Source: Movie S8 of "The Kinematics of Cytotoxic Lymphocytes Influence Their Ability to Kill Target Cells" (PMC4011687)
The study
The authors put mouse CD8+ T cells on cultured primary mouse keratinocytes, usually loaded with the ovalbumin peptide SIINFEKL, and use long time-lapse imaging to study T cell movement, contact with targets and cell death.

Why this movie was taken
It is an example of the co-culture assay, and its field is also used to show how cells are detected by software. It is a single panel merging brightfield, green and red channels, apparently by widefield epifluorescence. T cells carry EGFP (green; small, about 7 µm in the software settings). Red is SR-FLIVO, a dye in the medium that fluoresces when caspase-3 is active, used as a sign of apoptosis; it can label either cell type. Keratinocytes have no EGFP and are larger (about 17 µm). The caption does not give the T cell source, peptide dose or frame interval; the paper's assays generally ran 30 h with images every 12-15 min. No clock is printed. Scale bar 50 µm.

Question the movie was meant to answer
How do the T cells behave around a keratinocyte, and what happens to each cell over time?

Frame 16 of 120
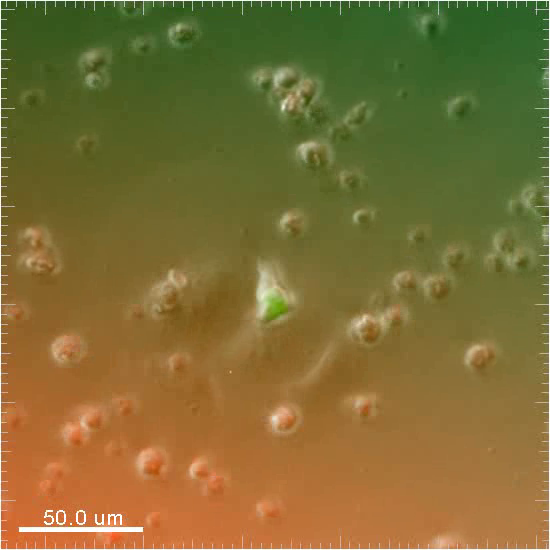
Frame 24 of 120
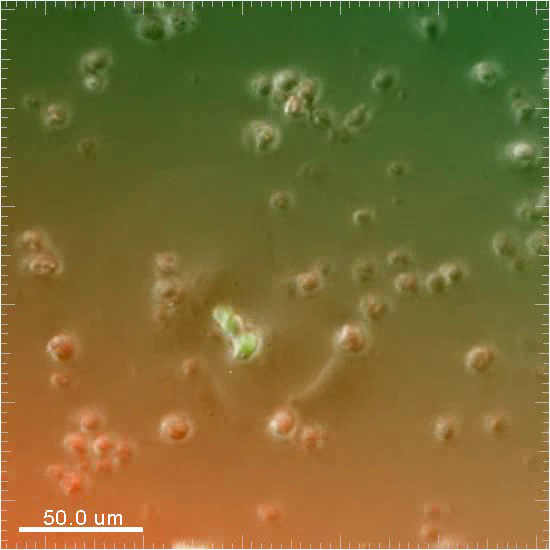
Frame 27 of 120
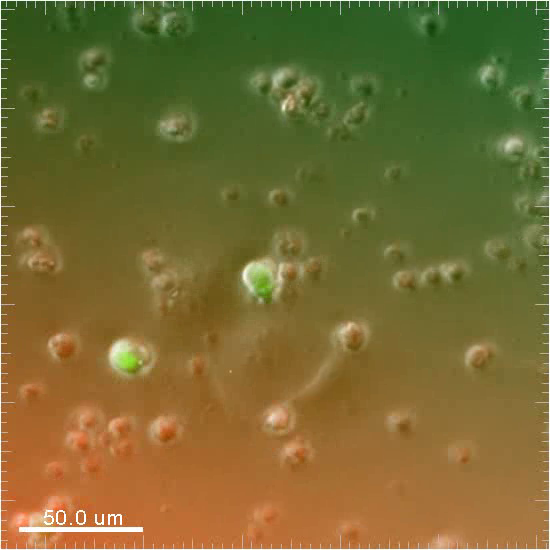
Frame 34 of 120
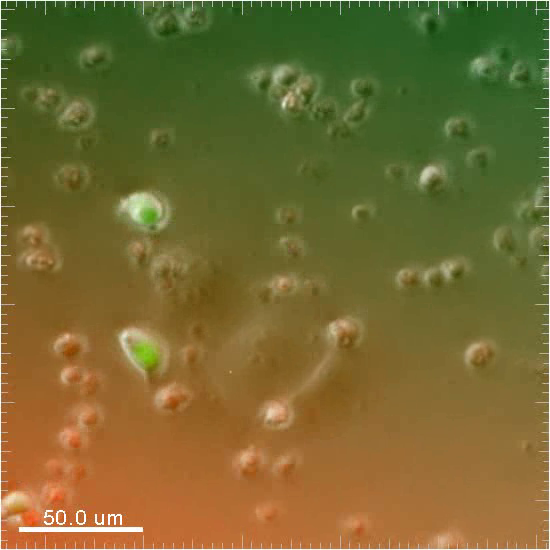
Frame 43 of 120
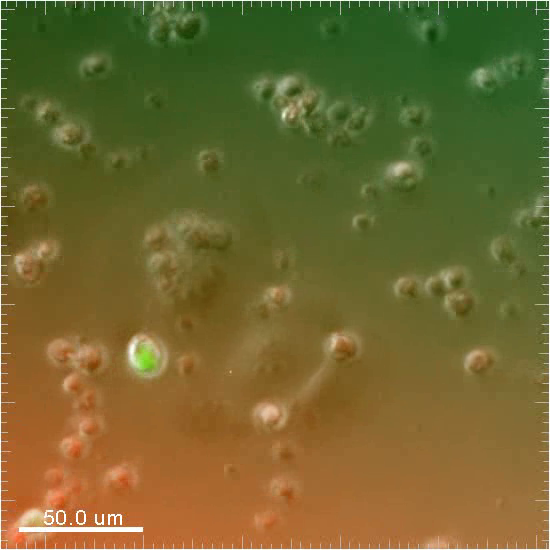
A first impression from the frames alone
T cells die abruptly beside living keratinocytes, and at least one remnant stays low in caspase dye for hours. Seen: EGFP disappears within one frame at 12-13, 39-40, 53-54 and 109-110, each time leaving a granular ghost almost in place. The first three losses come before any visible keratinocyte death. The third remnant can be followed from frame 55 until it joins the dead mass, and it stays paler in SR-FLIVO than nearby older bodies. Known: rapid loss of cytosolic EGFP fits membrane rupture. Inference: low signal in a persistent ghost makes rupture simply before dye binding a weaker explanation, and suggests ruptured cells do not take up the dye passively. The older positive bodies may have died by another route. Target-induced, fratricidal, activation-induced or culture-stress lytic death are all possible.

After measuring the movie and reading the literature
Killer T cells burst, leaving faintly caspase-stained remnants
Four killer T cells in this movie lose all their green label between two successive pictures and leave pale remnants; three of these can be judged and hold little caspase dye, but in another movie of the same paper three of three such remnants turn red at once, so the kind of death stays open.

The tests that would settle the mechanism (a membrane-integrity dye, fast imaging, single cells under inhibitor or without targets) cannot be run on these movies. The nearest available test, whether remnants elsewhere turn red, came out partly against the finding.

What is seen: four of four named T cells in this field lose their green label between consecutive frames (12-13, 39-40, 53-54, 109-110), leaving a granular ghost almost in place. No spliced frame explains this. Three of the four losses precede the neighbouring keratinocyte's reddening; the fourth follows it.

In the red-only version, three of four ghosts are pale: about 0.04-0.13 above local background, against medians of 0.20-0.30 for nearby small bodies. They are not empty, since blank patches reach 0.03-0.06, and ghost 3 brightens over 24 frames. Ghost 2 is redder but touches a red body. No red rise precedes loss in any of the four, but shading of live cells in this channel makes that a weak test.

Sudden loss repeats in both independent movies followed frame by frame: three events in S1 and two in S7. Pale remnants do not repeat consistently: none of three in S1, one of one judgeable in S7, which stays non-red for about five hours. In S1 one cell blebs, swells and bursts, with its remnant red-speckled at once, and another has red specks one frame before loss. S1 also shows a green signal that vanishes for three frames and returns, so green loss without a ghost is not proof of death.

Rupture is the best reading of the four S8 events. That it is a late stage of caspase-linked death, with dye-bound caspase leaking away, is an inference and only somewhat more likely than not. The EGFP is nuclear-targeted, so nuclear contents must escape too. The caspase-3 inhibitor improves T cell survival but leaves residual death (Fig 3D). T cell death is higher without peptide (Fig 8A), which speaks against a simple target effect; the authors favour culture stress, and activation-induced death at the highest dose.

The source paper, the only one opened, reports how much T cell death occurs, not its sudden form. Its spot annotation marks a ghost and also live green cells as red. Lytic end stages of apoptosis are known in other cells from abstracts. What remains is a modest caution about dye-based death counts.

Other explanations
1. Primary caspase-independent lysis (necroptosis, ferroptosis, perforin damage): about 20%. For: 4 of 7 judgeable remnants pale (3 in S8, 1 in S7). Against: 3 of 7 red (all S1), and Fig 3D. Untested directly.
2. Photodamage or culture stress as trigger: about 20%, overlapping the others. For: Methods describe phototoxic swelling at high exposure frequency, and the authors suspect poor medium and nutrient competition. Against: authors report none detectable at 12-15 min.
3. Target- or activation-induced death: cannot be told here. Against a simple target effect: T cell death is higher without peptide (about 85% against 45%, Fig 8A, read by eye). For, at the highest dose: Fig 8B and Discussion.
4. Optical cause. For EGFP loss in S8, under 5%, because ghosts remain; but green does drop out and return in S1 at 85-88. For low red, about 40% as a part cause: S8 red is uneven, compressed and shaded, whereas confocal S1 ghosts are red.
5. Fratricide: untested; no green neighbour was touching at losses 2 and 3.

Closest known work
PMC4011687 (source; the only paper opened, and so the nearest known opened): same assay; reports T cell death and its caspase-3 dependence. Left as new: only the description of sudden rupture with pale remnants.
Search abstracts only, not opened: PMC8720079, GSDME permeabilises L929 cells in secondary necrosis after anti-Fas; same kind of end stage, other cells. PMC12697764, secondary necrosis after caspase activation can occur without GSDME. PMC6100089, GFP as viability readout in A549 cells. PMC6994697, time-lapse separation of lytic death from apoptosis, label-free. PMC5814191, extended time-lapse of CD8 T cells killing keratinocytes; may contain such T cell deaths, so novelty is not established.

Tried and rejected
Spliced or repeated frames, cell exit and focus loss do not explain the four S8 losses. Ghost red tested against blank patches and older bodies: low, not zero, and ghost 3 rises. Ghost 2 and late ghost 4 rejected as evidence because of touching red bodies. Pre-loss red in S8: none in 4, weak test. First reader's refutation test (remnants becoming strongly positive) came out mixed: not in 3 S8 ghosts, moderately so in 3 of 3 in S1. Four searches found no paper on lytic CTL death beside keratinocytes; weak evidence of absence. Not done: single-cell comparison without peptide or without keratinocytes (no movie of T cells alone is listed; S5 not followed).

